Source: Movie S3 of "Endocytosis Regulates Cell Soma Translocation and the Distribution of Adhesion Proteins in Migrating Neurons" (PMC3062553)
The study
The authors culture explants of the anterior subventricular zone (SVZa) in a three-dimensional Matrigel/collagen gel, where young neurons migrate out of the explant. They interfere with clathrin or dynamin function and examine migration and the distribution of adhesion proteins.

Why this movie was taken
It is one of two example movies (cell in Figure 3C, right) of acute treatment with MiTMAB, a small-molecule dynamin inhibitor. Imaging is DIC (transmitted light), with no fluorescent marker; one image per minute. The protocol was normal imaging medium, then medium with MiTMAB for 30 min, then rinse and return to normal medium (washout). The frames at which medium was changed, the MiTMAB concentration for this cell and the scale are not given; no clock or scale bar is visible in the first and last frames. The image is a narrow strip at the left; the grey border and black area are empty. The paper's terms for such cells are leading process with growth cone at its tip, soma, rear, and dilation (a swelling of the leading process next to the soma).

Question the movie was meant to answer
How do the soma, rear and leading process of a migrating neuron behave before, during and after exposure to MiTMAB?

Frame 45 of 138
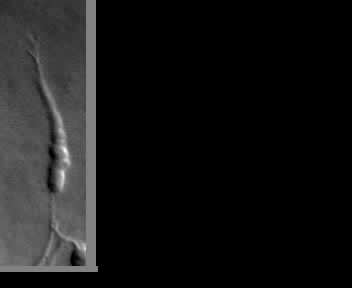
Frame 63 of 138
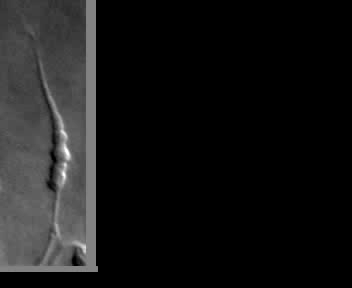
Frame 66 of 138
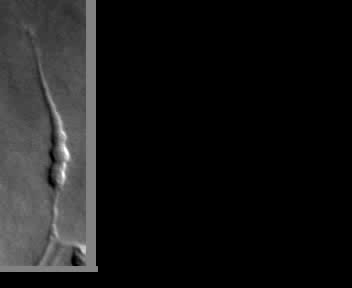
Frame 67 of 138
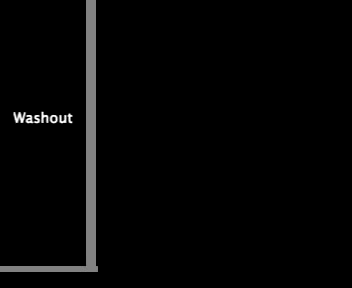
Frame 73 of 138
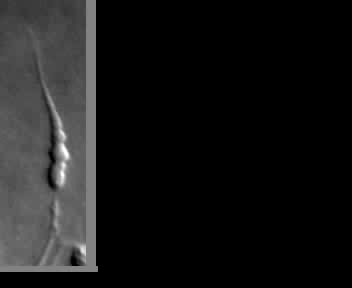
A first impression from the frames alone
A fine lateral spur on the soma flank disappears at about the same time as the rear tether parts. Seen in frames: during MiTMAB the forward swelling keeps an angular, rearward-pointing corner. A faint filament seems to run from it into the gel, clearest around frames 55-66, and the corner is still present at frame 75. By frames 79-83 that flank is smoothly rounded, and the rear tether has parted in the same interval. Inference: the cell may have had two separate anchors, one at the rear and one on its flank, and lost both within a few minutes of washout. Near-simultaneous loss at two sites would fit a cell-wide change in adhesion or membrane turnover, such as recovering dynamin, better than chance breakage of one strand. The alternative is that loss of rear tension let the soma round up and hid the spur.

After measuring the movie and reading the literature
Loss of a second side anchor not shown
In the one stalled young neuron filmed, a pointed corner on its side softened at about the time its tail let go, but the faint thread beside the corner did not measurably fade and may be part of the background, so a second anchor lost with the tail is not shown.

Was this neuron, stalled in MiTMAB, held by a rear tether and a flank thread, and did it lose both within minutes of washout? The tests that would decide it (focus series, membrane and adhesion labels, cutting the tether alone) cannot be run on this file, and only one cell with one tether loss is available.

Two parts are seen. The tether parts at frames 77-79. The soma's angular corner softens: its undercut is about 6 pixels in frames 54-66, 2.8 by frame 77, and 2.5-3.0 in 79-82. Softening begins while the tether is still joined, and a title card hides frames 67-72. A weaker corner was there before the drug.

Loss of the thread is not shown. Compared frame by frame, its contrast does not fall significantly at 3 of 3 positions between frames 54-66 and 79-90: two are unchanged (p=0.18 and 0.46) and the outer one rises (p=0.028). The same measure plainly detects the loss of the tether, from 40 to 15. A ridge is also present at the site in the average of frames with no cell.

Several results limit this. The thread is near the noise limit: at its inner end it beats its own background in 9 of 13 frames before, 4 of 12 after, and 4 of 20 with no cell. The empty-gel ridge is only at about the top 5% of random sites. Template matching is weak evidence, since unrelated shifts sometimes match better, and compression blocks are strong. I also withdraw the return of the corner at frames 91-100, because the cell's rear end had moved into the measured window.

My best account, at about 60%, is a faint stationary background feature next to a soma whose corner softens as the rear draws up. That is an inference; what the feature is, and why the corner softens, are untested. A cell-edge or compression effect, or a short filopodium, remains possible. The two-anchor reading keeps about 8%.

Recovering dynamin is a poor cause here. Figure 3C gives 30 uM, at which Figure S2A shows no fall in transferrin uptake, and cells waited about an hour after washout before moving. The one other MiTMAB cell rounds its angular rear early in drug and has no lasting tether, so it cannot test the pairing.

The source paper already shows the tether and reports tails under MiTMAB. Rounding after partial detachment is known in other cells. What is left is a rough overlap in time, in one cell.

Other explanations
(a) Cell-edge DIC or compression effect with no fibre, ~20%. For: strong 8-px blocks, boundary at y=160/168; contrast highest when the corner is sharpest, 55-57 and 64-65. Against: not reproduced at block-spaced shifts; ridge without a cell, itself weak.
(b) Real short flank filopodium that does not part at 77-79, ~12%. For: hook left after subtracting empty gel in 54-57. Against: contrast is already -0.4 to 3.1 in 58-62, still in drug.
(c) Two anchors lost together by recovering dynamin, ~8%. For: corner softening and tether loss within a few frames; proximal detections 9/13 to 4/12. Against: no significant loss at 3 of 3 positions, distal contrast rises; corner softens before the tether parts; at 30 uM, the dose in Figure 3C, transferrin uptake was not reduced (Figure S2A), though surface integrin rose (S2C); cells waited on average 63.8 min after washout before moving (n=16).

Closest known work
Nearest: PMC3062553 (source, opened). Same cell; it shows the tether before and after washout and reports more tails under MiTMAB. What is left is only the rough overlap of corner softening and tether loss in one cell. PMC10165398 (opened, passages): partial adhesion loss triggers actomyosin-driven rounding with retraction fibres; differs in being cultured non-neuronal cells detached by enzyme. PMC6863396 (opened, passages): rear retraction in 3D matrix linked to membrane tension; cancer cells. PMC7490296 (review, opened, passages): lower soma adhesion accompanies neuronal translocation; no two-site loss.

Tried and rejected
Fixed-threshold edge tracking, replaced by an edge at 40% of local peak. Template correlation as proof of a fixed feature: downgraded, because unrelated shifts sometimes match better. Renewed undercut at 91-100 as return of the corner: withdrawn, because the rear end enters the measured window. Empty-gel subtraction: too noisy. First block script failed, rerun. Tether as the neighbour's process: less likely, since it extends from the retreating soma rear at 16-26, though a changing stub stays on the neighbour's branch point after 79.

